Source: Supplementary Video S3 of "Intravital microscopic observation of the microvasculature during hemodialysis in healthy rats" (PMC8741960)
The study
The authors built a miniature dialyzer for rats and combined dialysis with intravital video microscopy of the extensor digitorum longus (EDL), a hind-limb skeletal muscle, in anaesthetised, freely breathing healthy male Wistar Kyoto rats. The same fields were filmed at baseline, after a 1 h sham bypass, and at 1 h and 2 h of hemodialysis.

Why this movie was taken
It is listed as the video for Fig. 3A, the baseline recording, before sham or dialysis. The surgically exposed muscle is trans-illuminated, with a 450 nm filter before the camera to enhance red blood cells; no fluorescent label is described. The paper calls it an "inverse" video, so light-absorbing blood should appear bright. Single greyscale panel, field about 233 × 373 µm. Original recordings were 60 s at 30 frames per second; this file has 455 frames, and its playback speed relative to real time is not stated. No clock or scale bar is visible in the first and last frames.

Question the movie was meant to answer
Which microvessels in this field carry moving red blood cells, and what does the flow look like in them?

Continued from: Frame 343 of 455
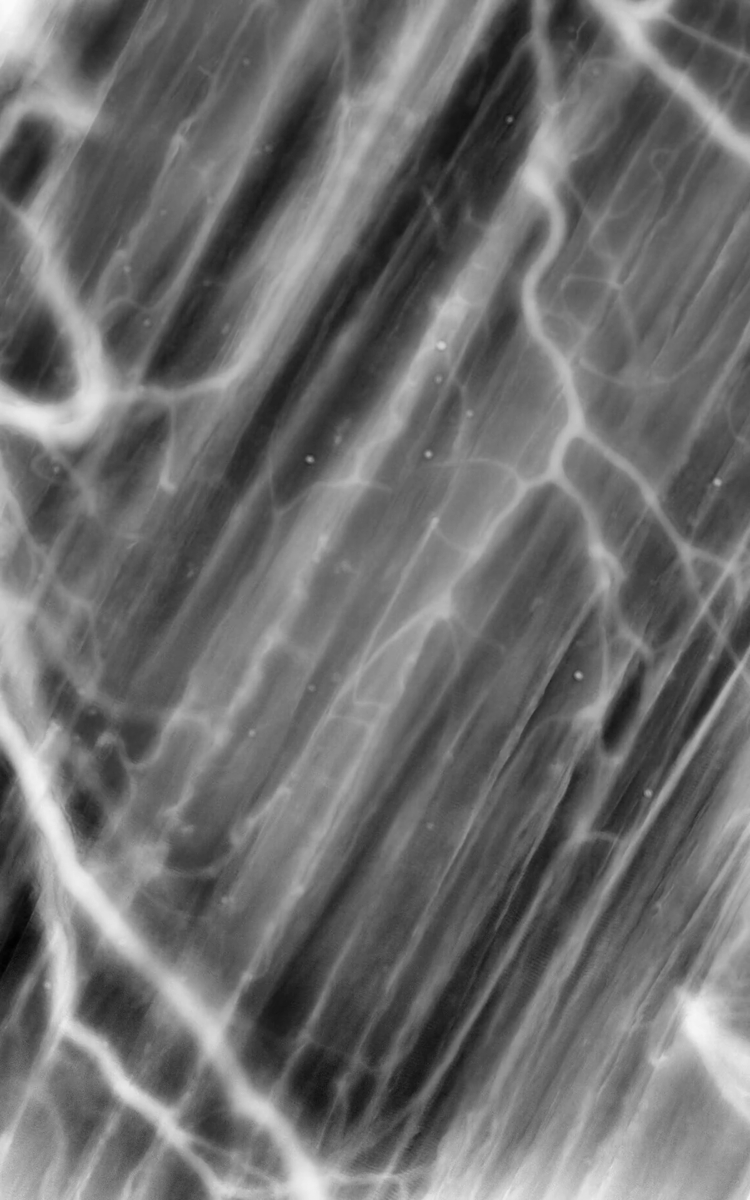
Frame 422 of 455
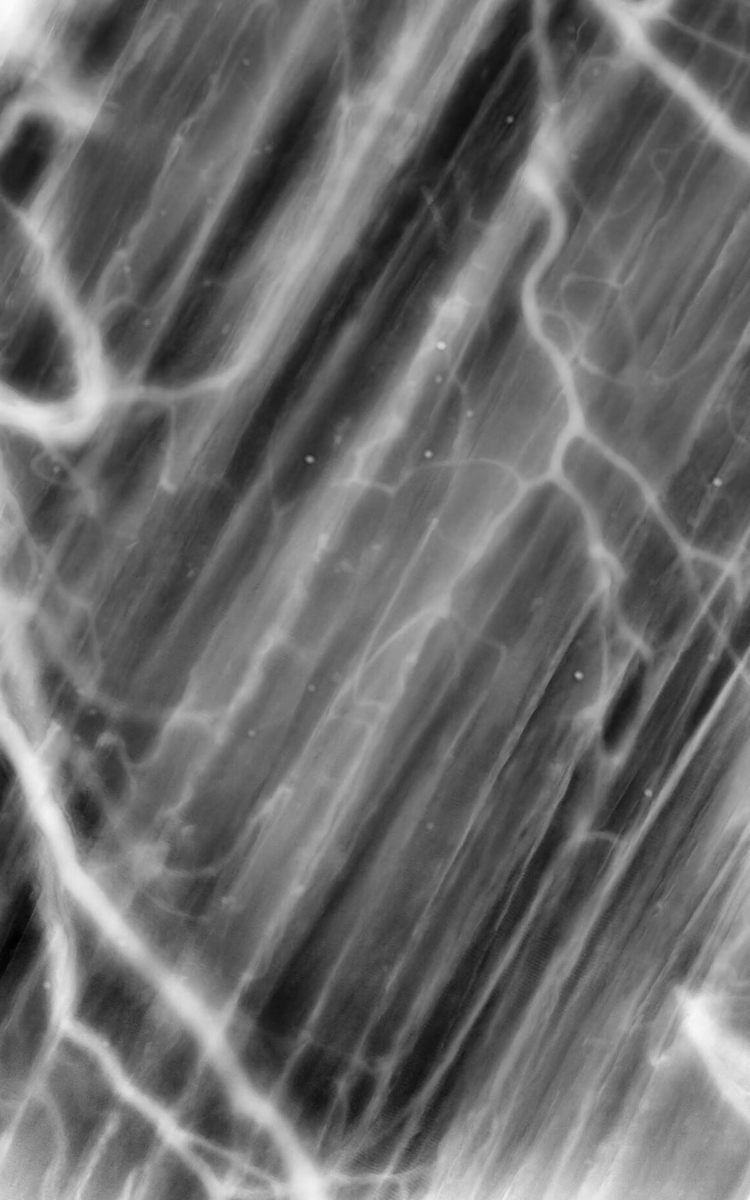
Red cells fill the cross-link again in the stretch near the left-hand branch, behind a plasma gap that has just moved on toward its far end. Earlier gaps crossed it near frames 346, 372–375 and 411–413, each lasting only a few frames and travelling away from the branch. The hooked capillary beyond the same branch is visible, but its stream has been rising and falling every few frames throughout, out of step with the cross-link. Their both being filled at this moment is coincidence more than a shared rise in supply, and the trunk's calibre shows no dilation.

Near the broad trunk, one real plasma gap passes: the hooked segment dims at 413–414, and the curved connection vanishes at 415–416 as the next column already fills the hooked segment behind it. That order gives the same direction as before, toward the broad trunk. The small breathing shifts near frames 354 and 396 leave both paths filled.

Leukocyte-like bodies continue to creep up the broad trunk's wall, some at only about 0.3 µm per frame, far behind the red-cell stream. Supply and drainage are therefore both running steadily.

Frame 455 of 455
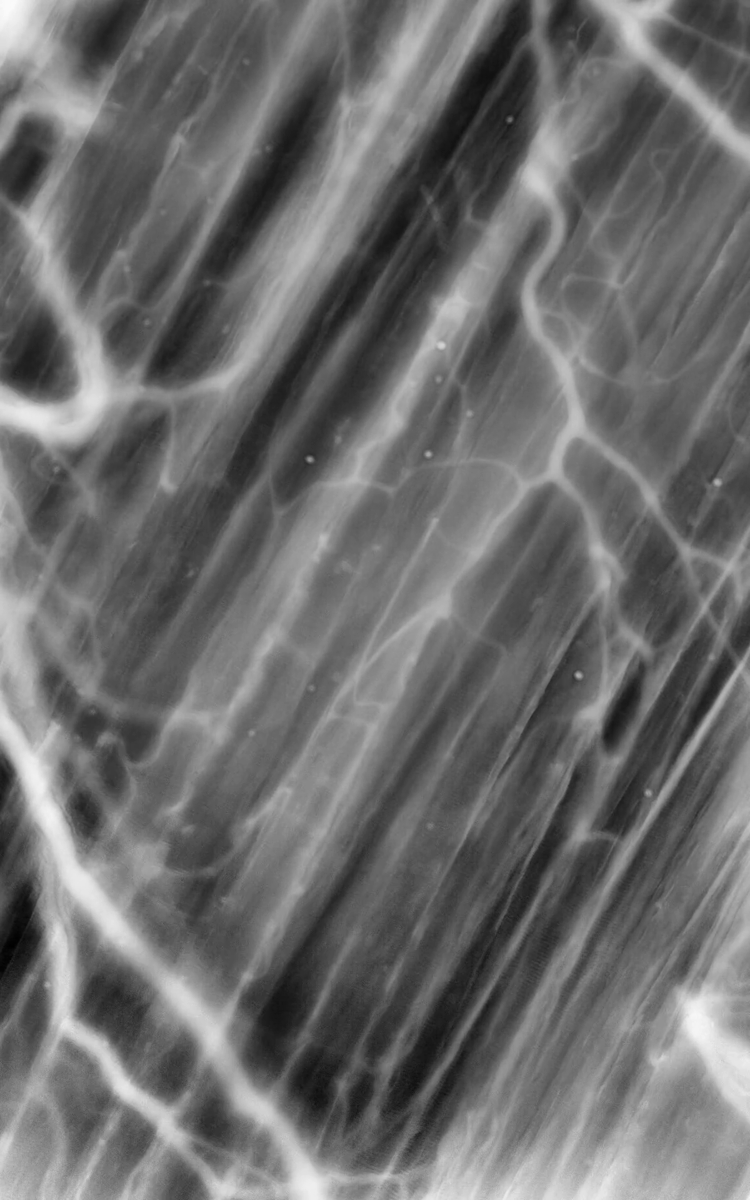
Red cells continue to leave the winding arteriole through its side paths and return toward the broad and looping venules, with short plasma gaps but no lasting change. The last gap leaves the far end of the cross-link at about frame 424, after which the cross-link stays filled to the end. The hooked capillary beyond the left-hand branch keeps changing from frame to frame as groups of cells pass.

The side branch below the looping vessel empties twice in quick succession, at 432–434 and 437–438, and refills from its deep end each time. The hooked segment thins slightly near 425–428, just before the curved connection does; both changes precede the breathing shift at about 434–437, so a weak plasma gap explains them better. Its column stays narrow until about 441, when blood again fills the bulge at its bend.

The larger vessels end with the calibre they began with, within a few per cent. At baseline, then, this muscle has steady arteriolar inflow and venular outflow, while single capillaries receive red cells in interrupted columns, probably because cells divide unevenly at branch points.

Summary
Red cells enter this resting muscle through the winding trunk, spread into capillaries, and leave through the looping vessel and the broad trunk. In the inverted absorption signal a capillary fades when plasma passes, although it stays open. The trunks stayed filled from frame 1 to 455, with calibre steady to within a few per cent (about 8.3 µm in the broad trunk and 6.5 µm in the winding one).

Fine paths were crossed by plasma gaps lasting a few frames. The side branch below the looping vessel emptied at frames 1–2, near 45, and at 111–113, 228–230, 268–271, 432–434 and 437–438. The hooked segment and then the curved connection emptied near 35–39, 47–51, 118–121, 157–160, 167–171, 242–245 and 413–416. The cross-link had gaps near 118–121, 208–217, 264–267, 298–301, 309–313, 343–346, 372–375, 411–413 and 420–424. Uneven division of cells at branch points probably explains these; small arteriolar changes remain possible.

Two movements should not be read as flow: a small jerk about every 41 frames, probably breathing, and a single loss of focus at about 43–62.

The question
Largely answered. Moving red cells are tracked in the winding trunk (about 45 µm per frame, toward its branches), the cross-link (about 16) and hooked capillary (about 10), both away from the branch, the hooked segment and curved connection (about 7–9, toward the broad trunk), the side branch (about 8, toward the vessel joining the loop), the joining branch (toward the loop) and the broad trunk (about 24, toward its upper end). Diverging flow makes the winding trunk an arteriole. Converging flow and slowly creeping leukocyte-like cells make the broad trunk and looping vessel venules. A fine path beside the narrower vessel carries cells away from the broad trunk's upper end, sometimes almost stalling. Flow is continuous in the trunks and interrupted in many capillaries. Speeds per second need the playback rate; at 30 frames per second, capillary speeds would be about 0.2–0.5 mm/s, somewhat above the mean of 0.15 mm/s quoted for rat EDL (PMC7064932). Capillaries without visible cells cannot be called closed.

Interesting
1. Leukocyte-like bodies creep along the broad and looping venules at about 0.3–1.5 µm per frame, some twenty or more times slower than red cells, even at baseline. This is probably rolling, perhaps promoted by surgical exposure. Confidence is high for the slow movement and moderate for the cause. Labelled leukocytes and P-selectin blockade would test it. It matters because dialysis could add to a rolling level already present.

2. The capillary beside the narrower vessel holds almost only plasma around frames 147–165, then a red-cell train crawls in at about 1–3 µm per frame. Other capillaries keep flowing, so the control seems local: plasma skimming, a low pressure difference, or a passing plug. Confidence is moderate. Labelled plasma and cells would show whether plasma also stops.

3. The cross-link and hooked capillary leave the same arteriolar branch, yet their red-cell content varies independently. Their apparent exchanges come from sampling rapid streams at single frames. Cells are probably divided almost at random over short times. Confidence is moderate. Red-cell flux counted in the parent and both daughters would test it, before and after a vasodilator.

